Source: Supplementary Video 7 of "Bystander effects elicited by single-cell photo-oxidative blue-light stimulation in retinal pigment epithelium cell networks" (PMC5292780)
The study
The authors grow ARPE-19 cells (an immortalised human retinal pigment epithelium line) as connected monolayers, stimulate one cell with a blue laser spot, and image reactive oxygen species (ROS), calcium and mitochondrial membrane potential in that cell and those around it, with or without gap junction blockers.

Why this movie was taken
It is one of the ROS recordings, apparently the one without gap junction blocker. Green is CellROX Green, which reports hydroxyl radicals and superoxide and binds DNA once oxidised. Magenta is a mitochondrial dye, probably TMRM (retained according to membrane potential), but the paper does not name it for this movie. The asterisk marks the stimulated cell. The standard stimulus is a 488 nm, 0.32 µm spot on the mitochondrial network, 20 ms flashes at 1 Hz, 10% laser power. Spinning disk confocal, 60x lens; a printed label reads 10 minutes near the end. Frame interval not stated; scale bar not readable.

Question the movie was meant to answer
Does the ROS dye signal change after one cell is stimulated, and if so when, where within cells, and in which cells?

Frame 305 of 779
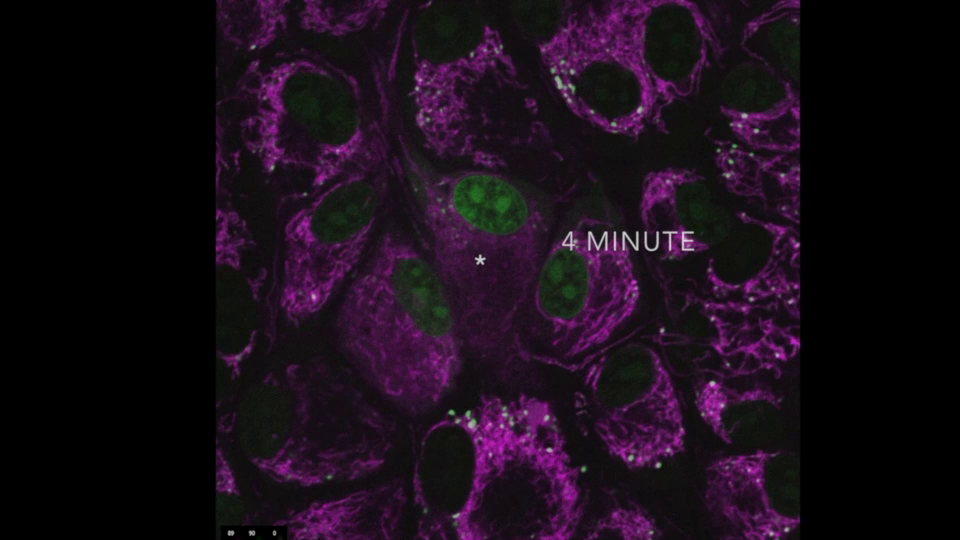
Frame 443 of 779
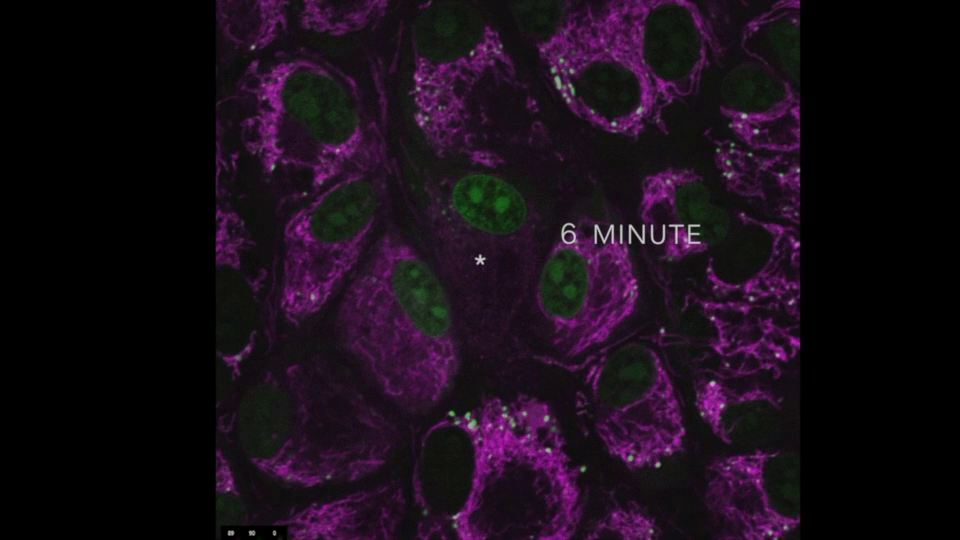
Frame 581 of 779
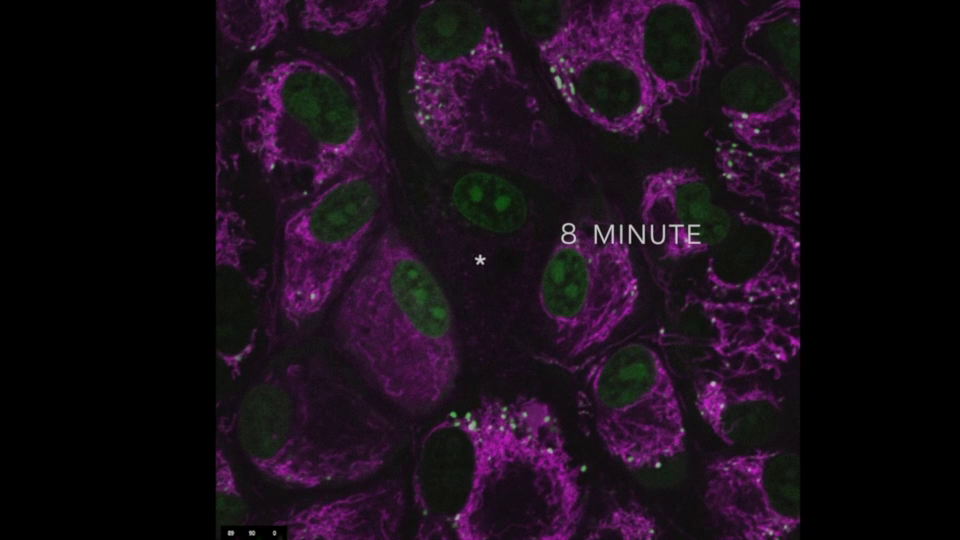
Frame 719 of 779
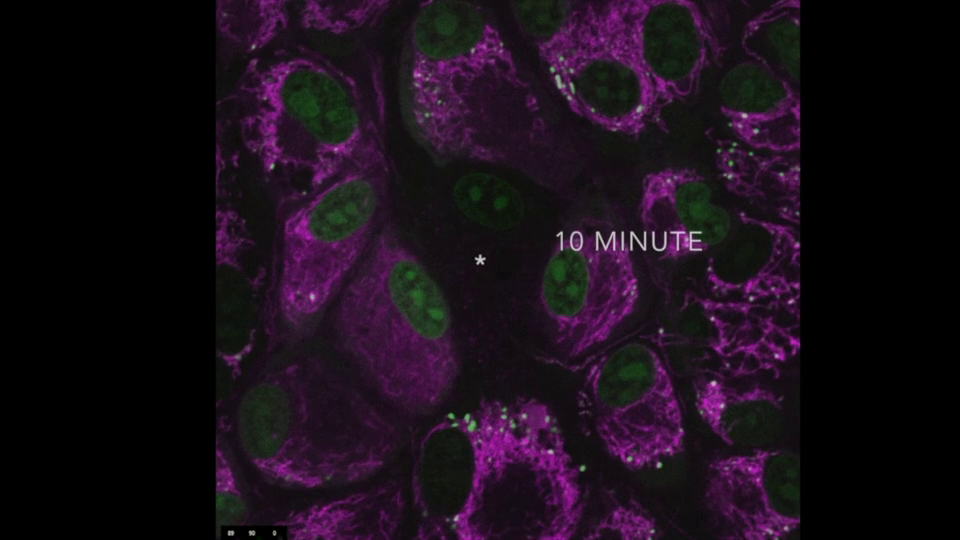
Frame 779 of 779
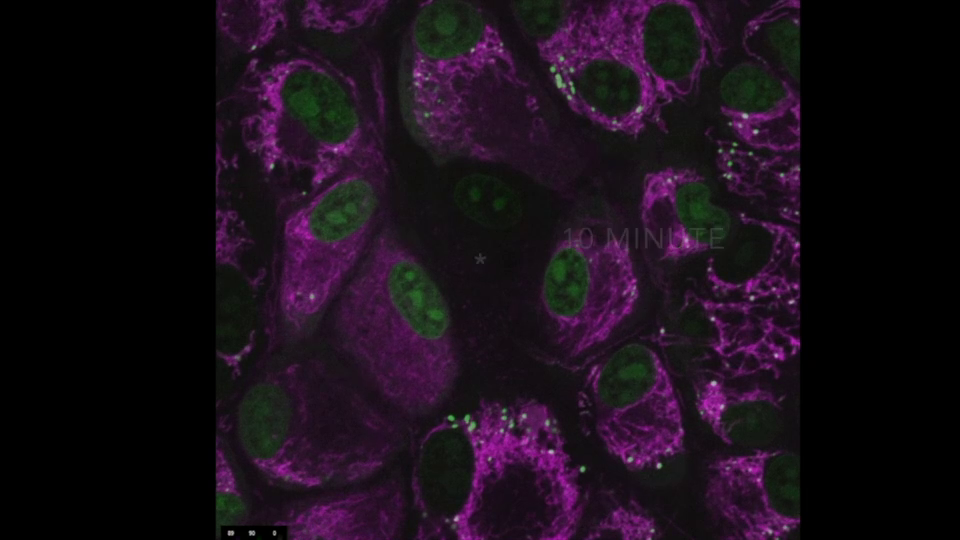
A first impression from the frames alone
Marked cell loses both dyes while nuclei around it brighten: dye transfer could mimic ROS spread. Seen: the marked nucleus loses most of its oxidised CellROX and its cytosol drains of mitochondrial dye, while the third responder keeps a strong cytosolic haze and several surrounding nuclei brighten. Established: gap junctions pass many small molecules, and cationic mitochondrial dyes are small. Inference: some dye leaving the marked cell may enter coupled neighbours, be trapped on their DNA, and look like spreading oxidation. A gap junction blocker would stop this too, so the blocker control could not by itself separate ROS relay from dye transfer. It cannot explain the first responder, which precedes the marked cell, and escape to the medium or bleaching by the flashes remain alternatives.

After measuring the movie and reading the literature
Stimulated cell loses its dyes; neighbours brighten independently
After the blue laser hits it, the target cell slowly loses both its oxidation dye and its mitochondrial dye, but in a companion movie with a gap junction blocker 7 of 8 measured neighbouring nuclei each gained more oxidation dye than the target's nucleus had ever shown, so dye passing from the target through gap junctions is unlikely to be the main cause.

The decisive experiments, loading one cell with oxidised dye or using a sensor that cannot cross junctions in these cells, were not done and cannot be run from movies. What follows is indirect.

The observation holds. In Video 7 the marked nucleus gains CellROX until about frame 270 and then falls almost to baseline, while its mitochondrial dye drains; 12 of 12 other measured nuclei brighten.

Video 7 alone does not settle whether dye moved. Only 2 of 12 nuclei made most of their gain before the marked nucleus began to lose dye; the other 10 gained mostly afterwards. Counting only near cells, the green budget could balance: the ring gained 170 thousand counts while the marked territory lost 211 thousand. Against transfer, the ring gained less green per pixel than farther zones, and its mitochondrial dye stayed flat while the marked cell lost 433 thousand. Rate correlations are mixed.

The stronger evidence is the blocker movie, Video 8. The first reader assumed a blocker would stop the spread under either reading. It did not: 8 of 8 measured neighbour nuclei went on rising after frame 441, when the marked nucleus was mostly empty. In 7 of 8 the gain exceeded the marked nucleus's peak content, and in one it was about eight times larger. This is one movie with one target; total dye in that cell is unmeasured and the block may be incomplete.

Loss from the target needs no gap junctions: it occurs in 5 of 5 other movies opened, 3 with blocker. Some other cells darken too. In the Fluo8 blocker movie the target fell to under a third of baseline while 3 of 4 other regions did not gain and one rose briefly. A leaking, injured cell is my inference; bleaching may share in it.

The source paper plots these events. Figure 2b shows the stimulated cell's CellROX falling below its start with and without blocker, and Figure 4b shows its TMRM loss. The text does not raise dye transfer where I read it. The video snapshots and Figures 1 and 5-7 were not opened.

In melanoma cells a genetically encoded H2O2 sensor also rose in bystanders, whereas endothelial work found gap junctions central. Dyes of these kinds can move between cells.

I find dye transfer unlikely as the main cause, with a minor share untested. Distant nuclei may partly reflect imaging light, since I saw no unstimulated CellROX movie. The caution is fair but of low interest.

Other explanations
1. Gap junction dye transfer as main cause of neighbour brightening (about 5%). For: late gain in 10 of 12 nuclei and a contact-only budget that could balance in Video 7. Against: 7 of 8 nuclei in Video 8, flat red ring, lower green gain per pixel near the target. 2. Minor junctional contribution (about 12%). For: amplitude and kinetics reduced by beta-GA (Figure 2b). Against: reduced ROS flux explains this equally well. 3. Oxidation by the imaging light in distant nuclei (about 15% as a material contributor far from the target). For: field-edge nuclei rise steadily; no unstimulated CellROX movie seen. Against: Methods state imaging alone did not change CRG; onset is earliest near the target. If true it weakens my all-nuclei budget and edge argument, not the near-target ones. 4. Bleaching by the flash as the main cause of the target's loss (about 15%). For: spot stays in that cell. Against: nuclear green rises for about 3.5 min under the same flashes, and a second cell in Video 5 also darkens. 5. Release and re-uptake through the medium (about 5% for green; not excluded for the outer red drift). 6. Focus change: possible partial cause; nucleoli stay sharp. The percentages overlap and need not add to 100.

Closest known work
NEAREST: PMC5292780 (source, opened): it plots the target's loss of CRG and TMRM and the blocker-resistant rise in neighbours. Left as new is only the explicit dye-transfer budget, which is a negative check. PMC6829494 (opened): focal photosensitiser activation in one melanoma cell; the genetically encoded HyPerRed sensor reports H2O2 in bystanders and falls below its start in the irradiated cell. Same design idea and the sensor the first reader asked for; differs in cell line, trigger and ROS species, so it does not test this monolayer. PMC5680572 (opened at passages): same group, rapid death of the stimulated cell, ROS transfer not needing gap junctions. PMC3402439 (opened): local oxidative insult in endothelium, DCF rise in bystanders, dye coupling tested separately, gap junctions central there, which goes against a general non-junctional rule. PMC8147027 (opened): DCF enters and leaves hepatocytes. PMC10917768 (opened): MitoTracker signal passes between cells by contact. PMC13030966 and PMC4496347: search results only.

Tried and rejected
Rate match between marked loss and zone gain: ring r = -0.40 green and 0.04 red; 170-260 px green +0.31; beyond 260 px -0.40; no clear pattern, and not decisive. Timing as a general argument was withdrawn: it holds for 2 of 12 nuclei. The all-nuclei budget (454k against 143k) was demoted because distant nuclei may rise for other reasons. The first red field sum covered part of the field and was replaced by masked zones. The first Video 5 marked ROI missed the cell and was replaced. ROIs were placed by eye without segmentation. Positive control: the zone method detects the earlier ring red rise of about 600k (frames 17-201).

